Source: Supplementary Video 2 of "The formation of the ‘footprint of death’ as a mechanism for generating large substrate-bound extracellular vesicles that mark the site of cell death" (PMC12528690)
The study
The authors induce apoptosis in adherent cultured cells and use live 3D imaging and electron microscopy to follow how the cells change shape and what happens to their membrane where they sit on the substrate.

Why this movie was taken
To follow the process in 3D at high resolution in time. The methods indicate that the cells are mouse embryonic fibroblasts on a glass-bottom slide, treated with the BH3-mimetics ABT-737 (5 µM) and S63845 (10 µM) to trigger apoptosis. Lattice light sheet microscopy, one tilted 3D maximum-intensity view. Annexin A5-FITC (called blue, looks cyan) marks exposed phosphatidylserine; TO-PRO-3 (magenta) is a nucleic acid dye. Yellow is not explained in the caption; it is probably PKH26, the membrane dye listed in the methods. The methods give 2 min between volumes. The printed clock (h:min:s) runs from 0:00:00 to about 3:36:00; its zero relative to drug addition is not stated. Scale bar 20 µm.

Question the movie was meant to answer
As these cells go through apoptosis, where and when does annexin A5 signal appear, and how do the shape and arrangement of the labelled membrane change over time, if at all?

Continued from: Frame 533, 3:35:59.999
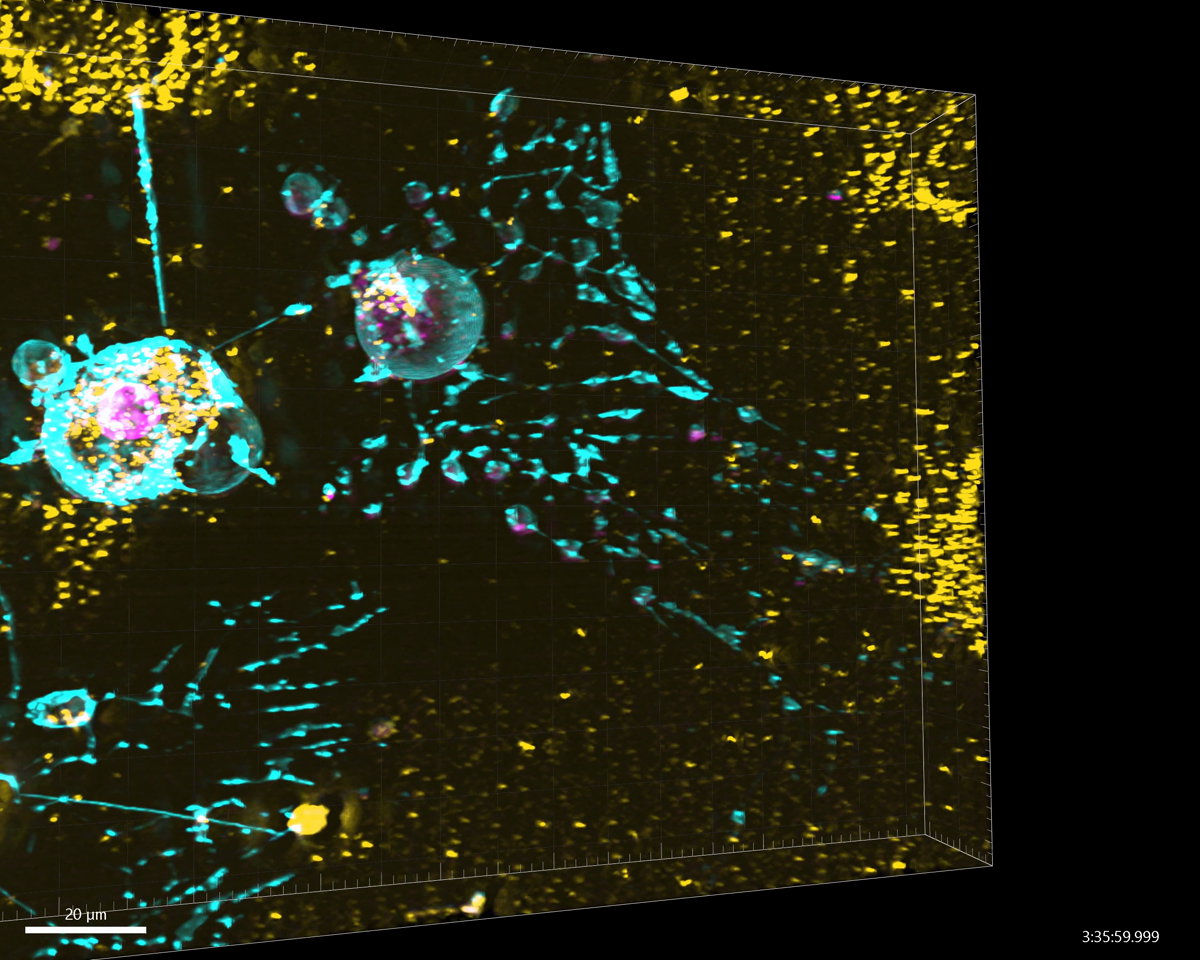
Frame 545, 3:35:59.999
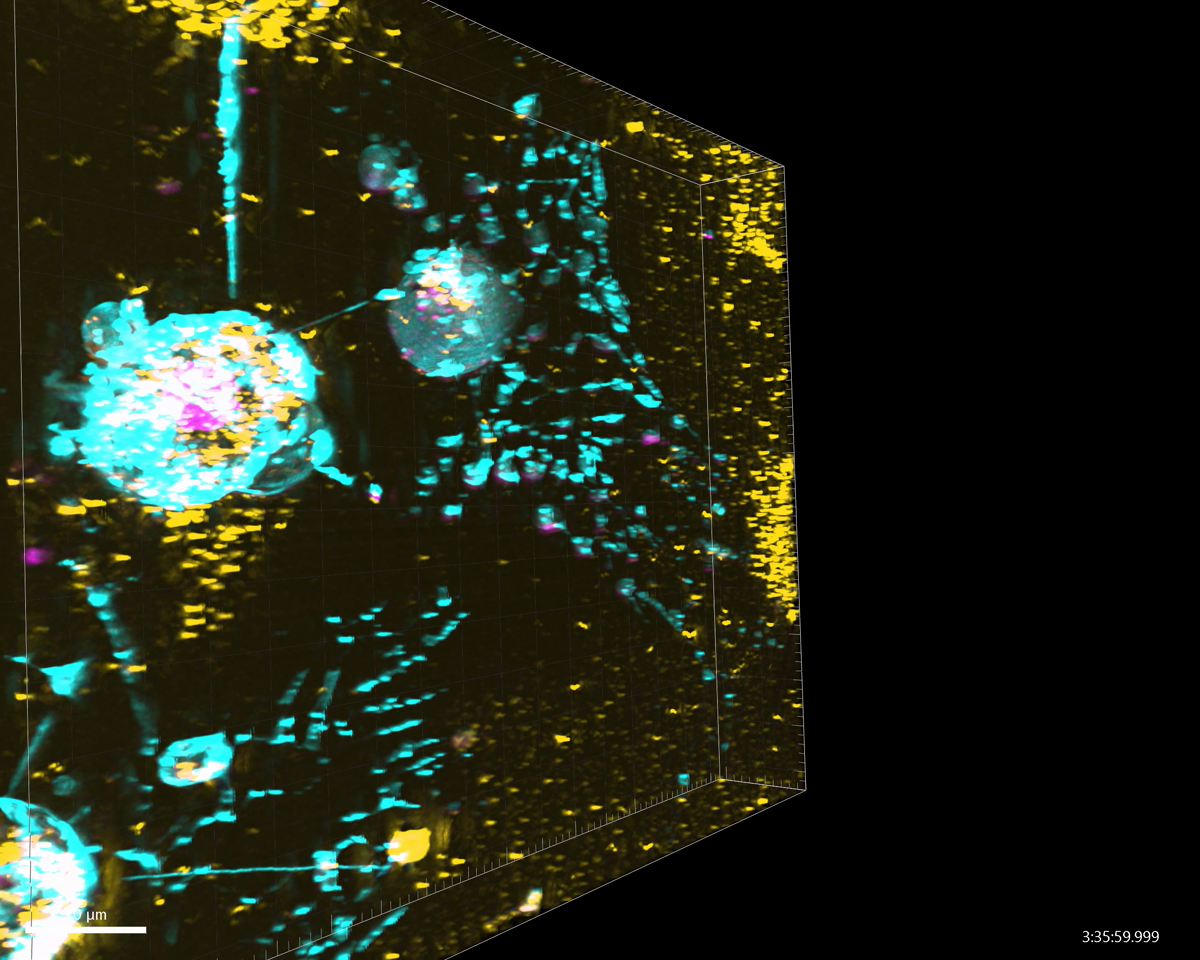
The dying fibroblasts do not change here: the clock is held while the volume turns toward edge-on, so the blister's shrinking outline and the footprint's crowding are perspective.

The lower cell's rounded body comes back into view with an annexin A5 rim around densely packed PKH26 puncta, as expected if contraction gathered its organelles. Between it and the central body lie two separate annexin A5-positive strands: one runs down from a small swelling toward the elongated fragment, the other links a triangular patch to the lower body's direction. The patch is probably a branch point where a membrane sheet was drawn into fibres, but which cell left it is unclear.

Annexin A5 now overlies much of the central nucleus, and the dim gaps are narrower, because this view looks through the labelled sides of the body. The gaps seen from above are therefore partly the cap lost above the imaged volume, though folded membrane may also make the label uneven. The tapering puncta group still lacks annexin A5, consistent with a separate, living cell.

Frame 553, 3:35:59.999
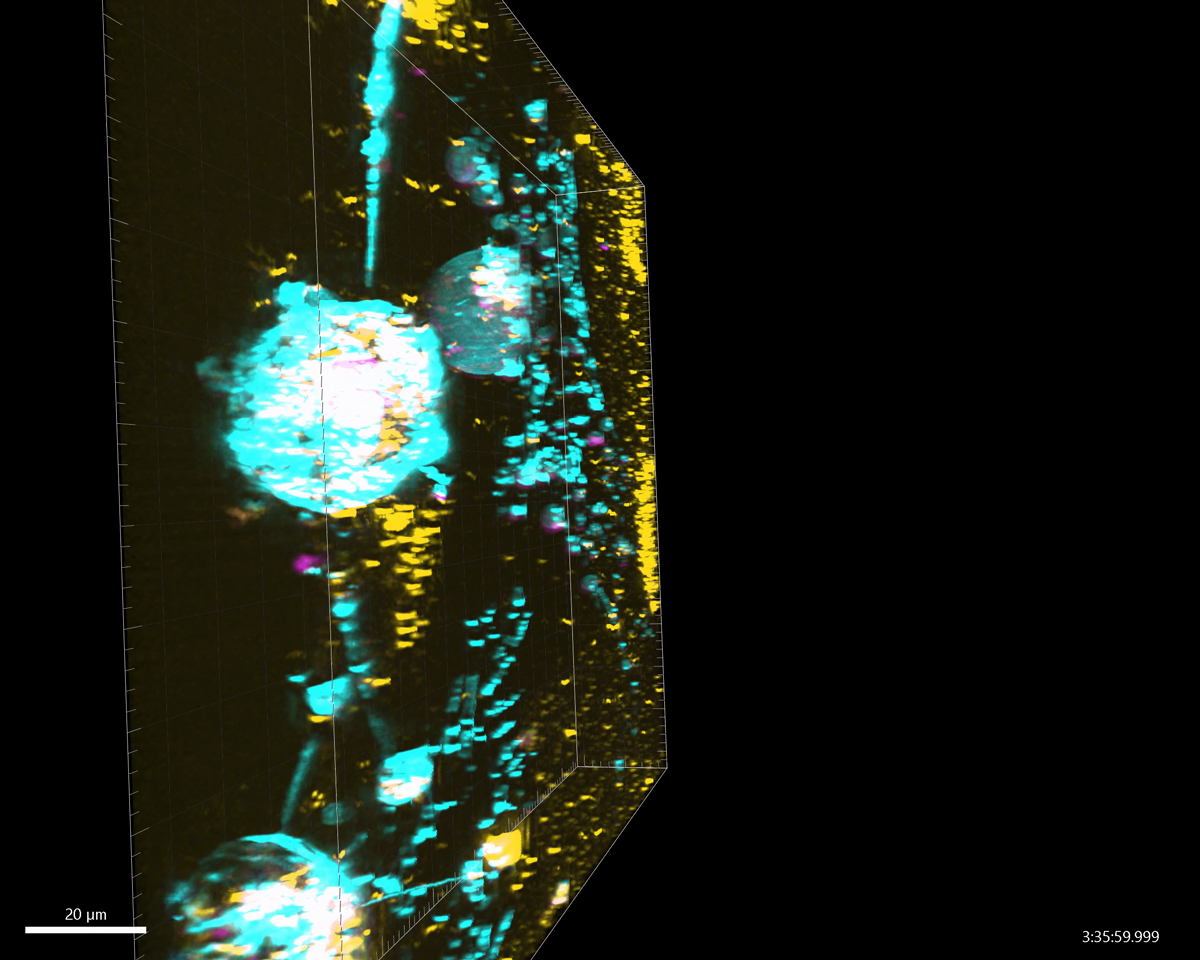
The dying fibroblasts do not change here: the clock is held while the volume turns closer to edge-on, so the blister's disappearance behind the central body and the whitening over its nucleus come from overlapping signals.

The changing angle helps sort out which cell left which membrane. The strand below the triangular patch keeps pointing to the rim of the lower rounded body, so the lower cell probably left that patch. The strand from the small swelling again passes beside the patch, heading toward the elongated fragment.

The lower body shows a dimmer region under annexin A5-positive arcs on its medium-facing side, while its PKH26 puncta crowd nearer the glass. This resembles the ballooned fragment's polarity and may be membrane lifting from the cytoplasm, although the volume's edge still cuts the cell. The tapering puncta group stays in the thin layer near the glass and free of annexin A5, again favouring a spread, living cell.

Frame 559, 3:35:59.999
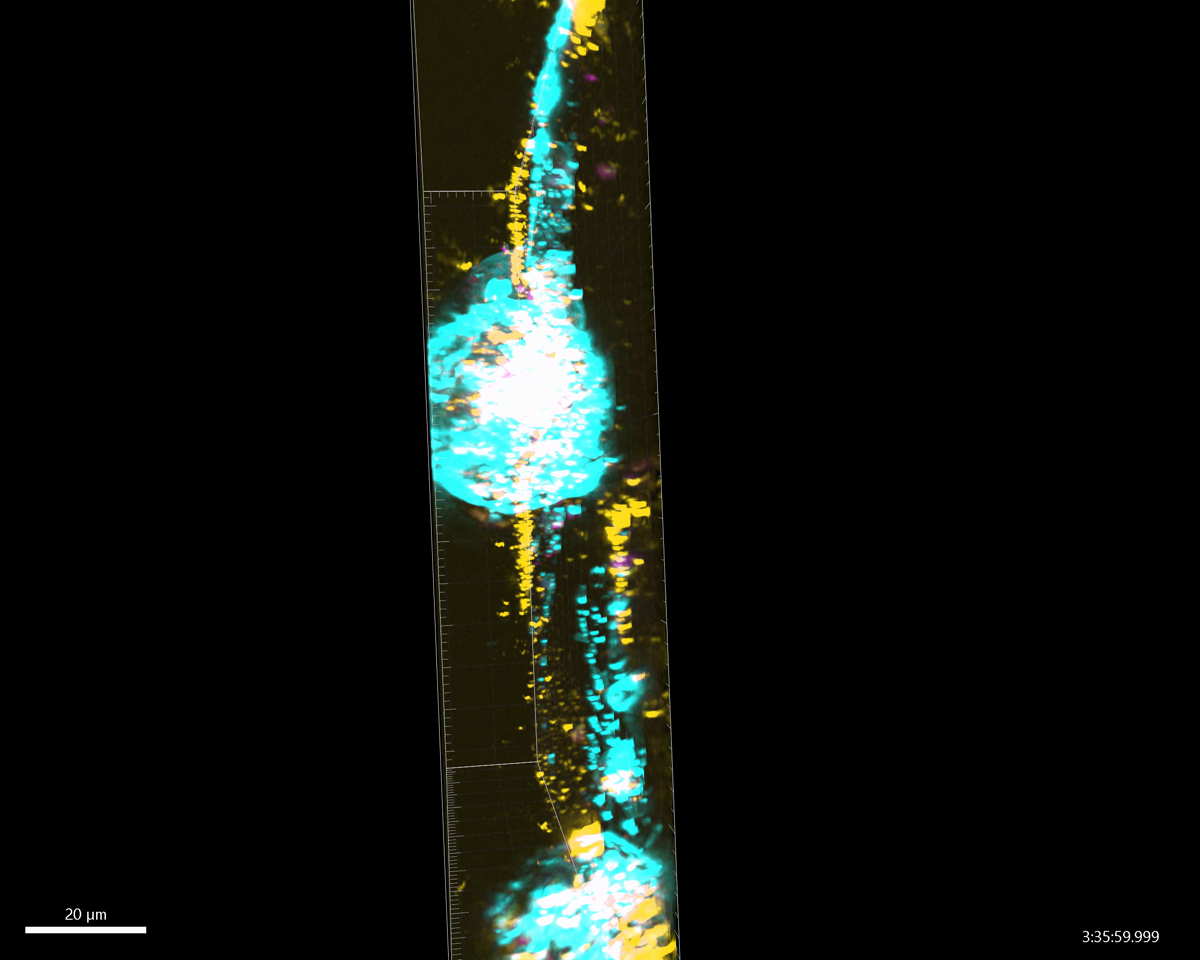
The dying fibroblasts do not change here: the clock is held while the volume turns through edge-on and slightly beyond. The ballooned fragment therefore only slips behind the central body.

This second profile shows both rounded bodies reaching the thin layer near the glass, so contraction has rounded them without visibly lifting them free. The lower body keeps its PKH26 puncta toward the glass and its dimmer, annexin A5-bounded region toward the medium, supporting the polarity I suggested. Perspective enlarges these nearer bodies, so their heights cannot be read from the scale bar.

The thick, beaded, annexin A5-positive strand ending near the central body seems to slope away from the glass toward it. It is probably a suspended tether pulled up as the cell rounded. The triangular patch also seems slightly raised, though foreshortening leaves this uncertain. Most footprint fragments and the annexin-poor tapering group still collapse into the glass layer.

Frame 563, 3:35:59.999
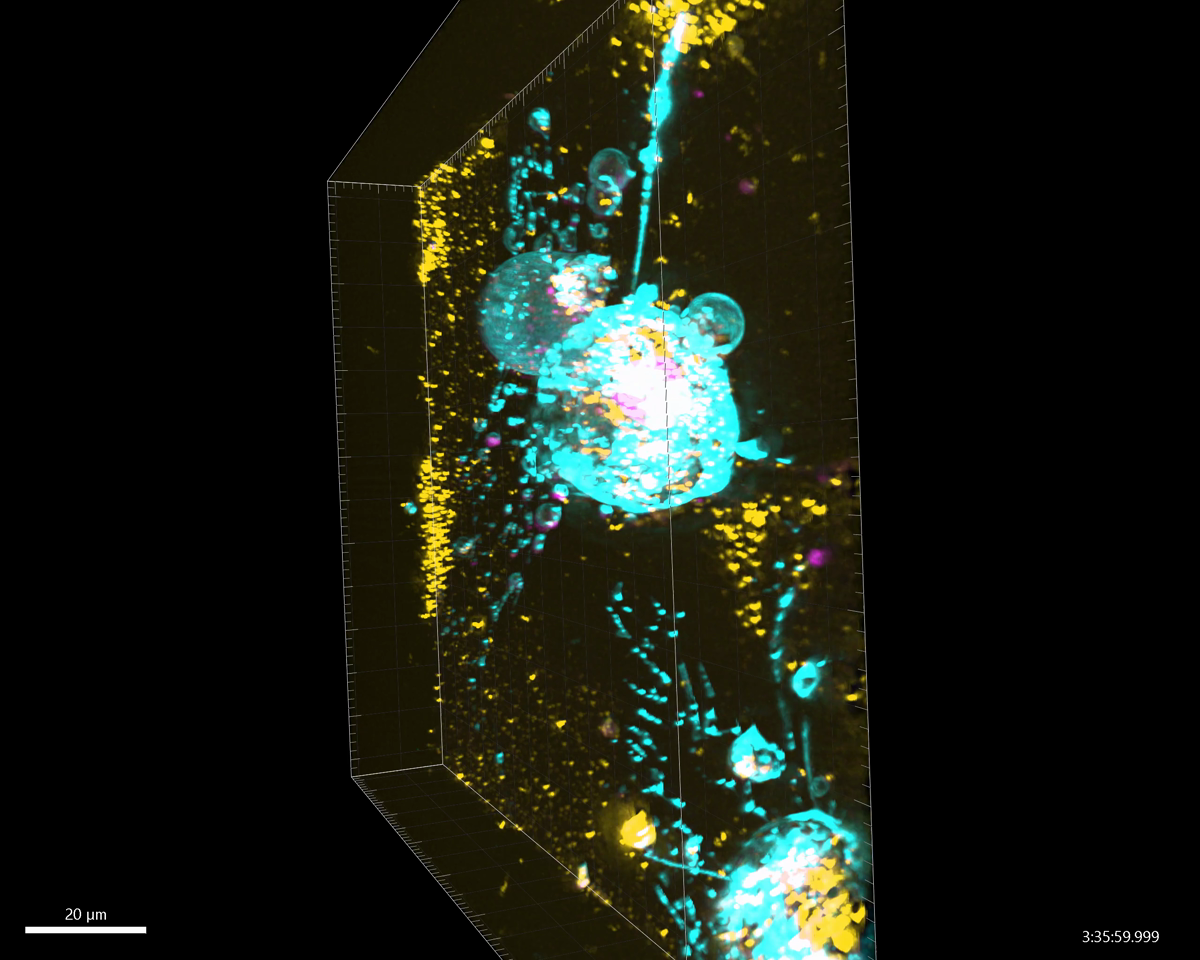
The dying fibroblasts do not change here: the clock is held while the volume turns from edge-on to an open view, so structures appearing beside the central body are emerging from overlap.

The thick beaded tether helps show how the retained body keeps contact with its surroundings. It tapers to a fine thread that keeps meeting the body's upper rim as the angle changes, favouring a real attachment over my earlier idea that it ends merely nearby. The thin annexin A5-bounded sphere, probably old debris carried at this rim, also stays against the body.

The lower cell's footprint opens into rows of short strands directed toward its rounded body, as expected if retraction fibres broke in place along the path of withdrawal. The triangular patch, if I follow it correctly, has a dim centre, suggesting a folded sheet or a vesicle rather than flat membrane. The tapering puncta group widens again and remains annexin A5-poor, consistent with a spread, living cell.

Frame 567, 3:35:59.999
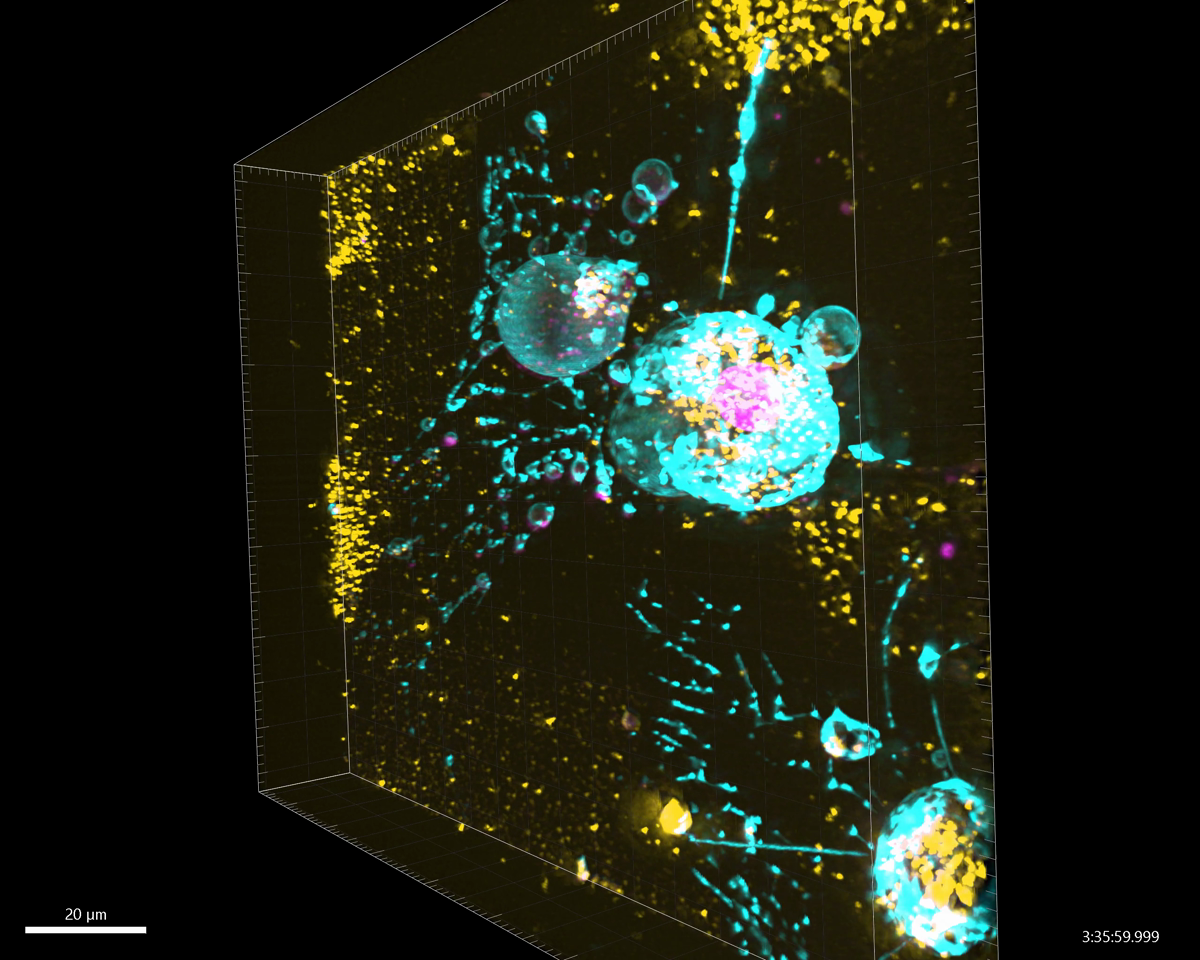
The dying fibroblasts do not change here: the clock is held while the volume keeps opening, so the ballooned fragment's separation from the central body and the blister's return are perspective.

The central nucleus now shows through with less annexin A5 over it than in the last view. The line of sight again passes through the body's top, whose cap lies above the imaged volume, so this thinning need not mean that phosphatidylserine is absent there; uneven folding may add to it.

The lower cell still keeps one long strand, unbroken from beside the puncta-rich fragment to within about 2 µm of its rim, while nearby fibres lie in short pieces. Fibres left by one cell therefore fragment unevenly, perhaps because tension or residual cytoskeleton differs between them. A faint, thin-shelled sphere stays with the strand between the triangular patch and this body, probably an early vesicle.

The thick tether's last stretch fades just short of the central body's rim, so my case for a real attachment remains likely but unproven.

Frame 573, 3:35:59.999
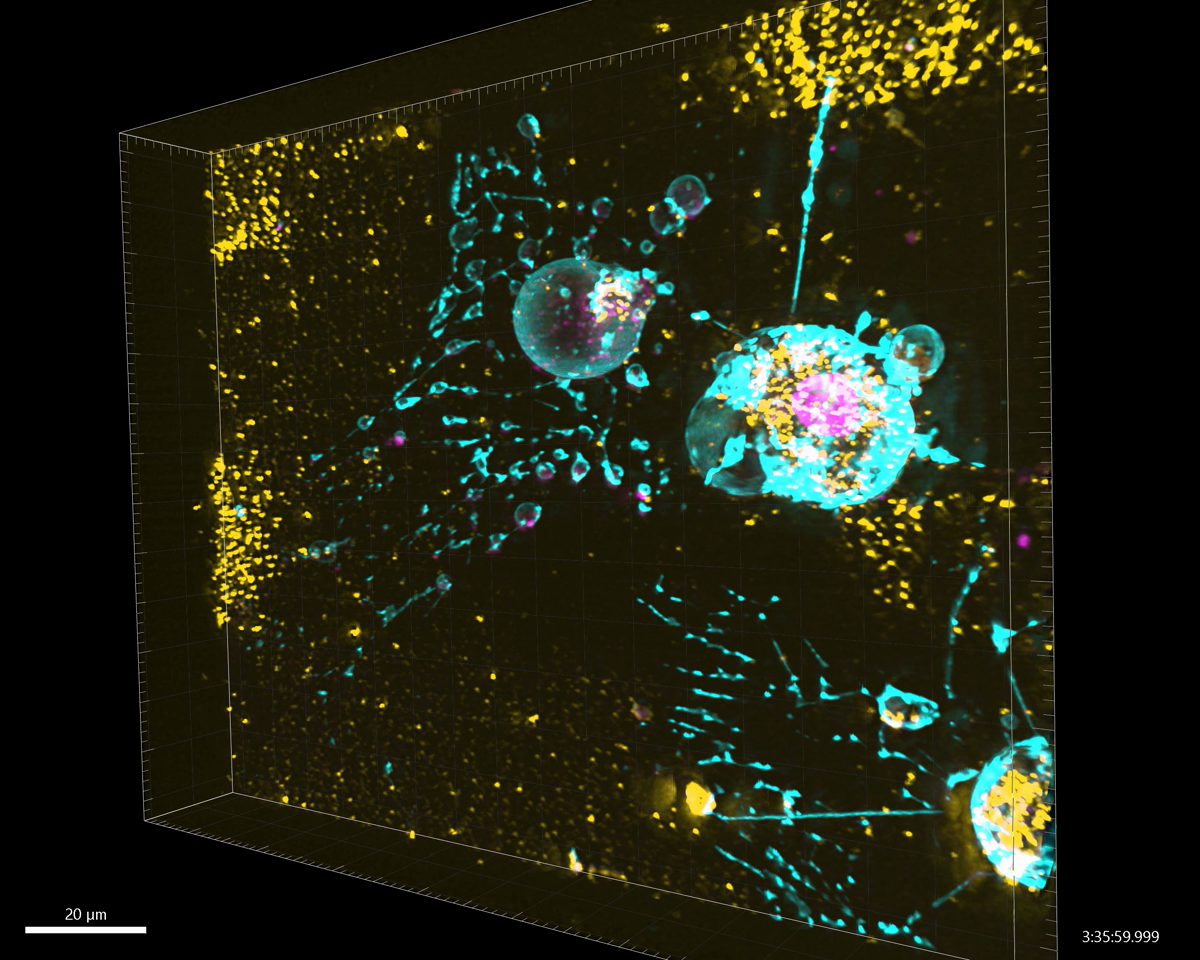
The dying fibroblasts do not change here: the clock is held while the volume opens further, so the ballooned fragment's wider separation and the blister's return are perspective.

The lower cell may have lost its last clear link to the footprint. Its long strand now stops about 5 µm short of the rounded body's rim, a gap that widens as the raised body swings clear of the strand's end. It may have broken, or it may pass into dim membrane beneath the raised body. Another thin, broken strand emerges on the body's far lower side, suggesting that this cell withdrew from several directions.

On the central cell, an annexin A5-bright, tapered flap comes into view against the thin-walled blister. It is probably the fibre end that I saw as a bulb there at 3:34, or folded membrane at the blister's edge. Its strong label beside the blister's faint shell again fits gathered versus stretched membrane.

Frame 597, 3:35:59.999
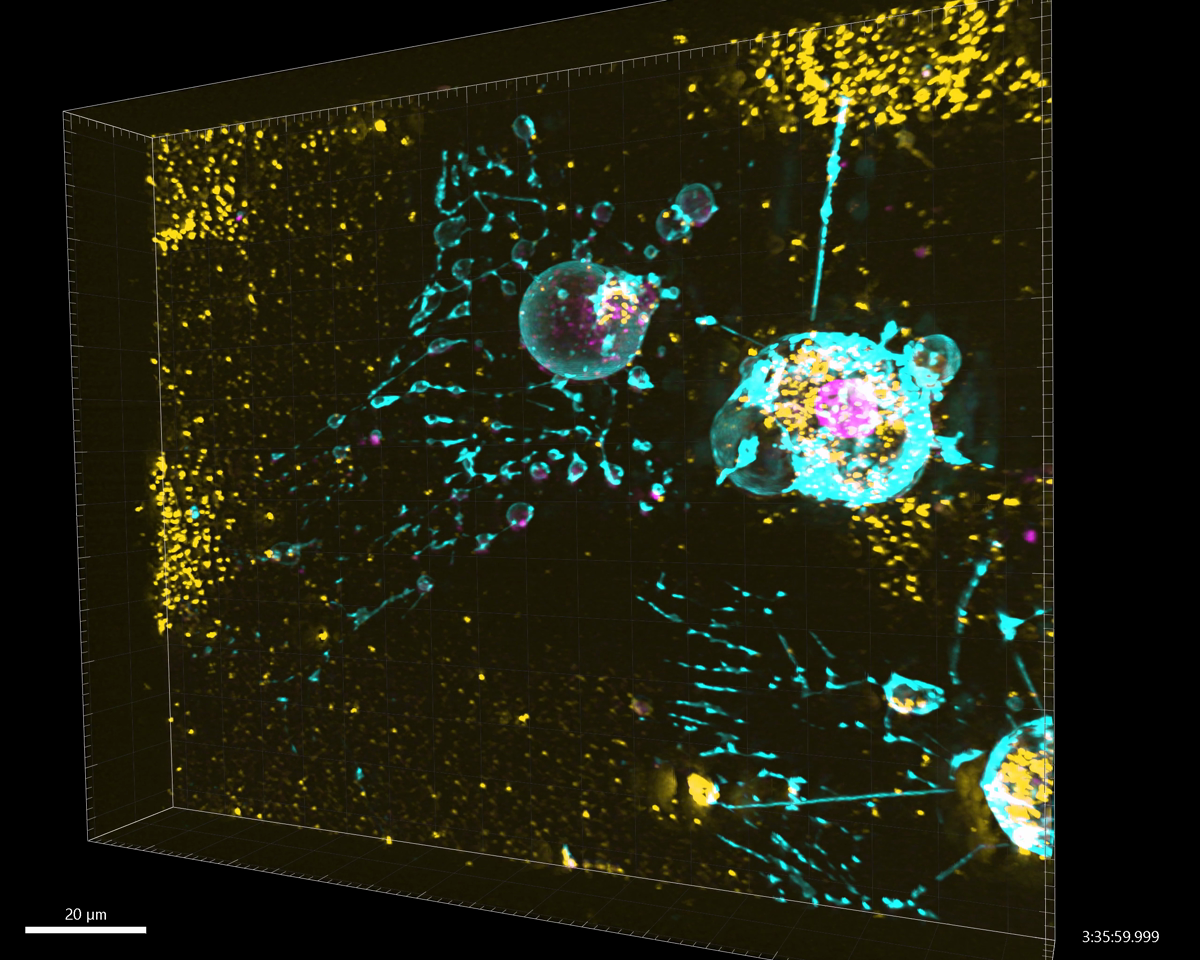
The dying fibroblasts do not change here: the clock is held while the volume opens slightly further and then turns partly back, so the blister's changing exposure is perspective.

The lower cell's long strand keeps pointing straight at its rounded body, and the gap of about 5 µm before the rim now stays roughly constant. Diffuse PKH26 signal, probably blur around the bright body, fills the gap and could hide a thin last link, so breakage remains unproven. The strand's straightness fits remaining tension or attachment to the glass, because a fibre that snapped free beside the central cell earlier curled and balled up.

The elongated fragment holds its few PKH26 puncta along one side of a dimmer, annexin A5-rimmed interior. This resembles the ballooned fragment's polarity on a smaller scale, perhaps limited swelling. On the central cell, the annexin A5-bright flap stays with the blister through both turns, favouring attachment over chance overlap.

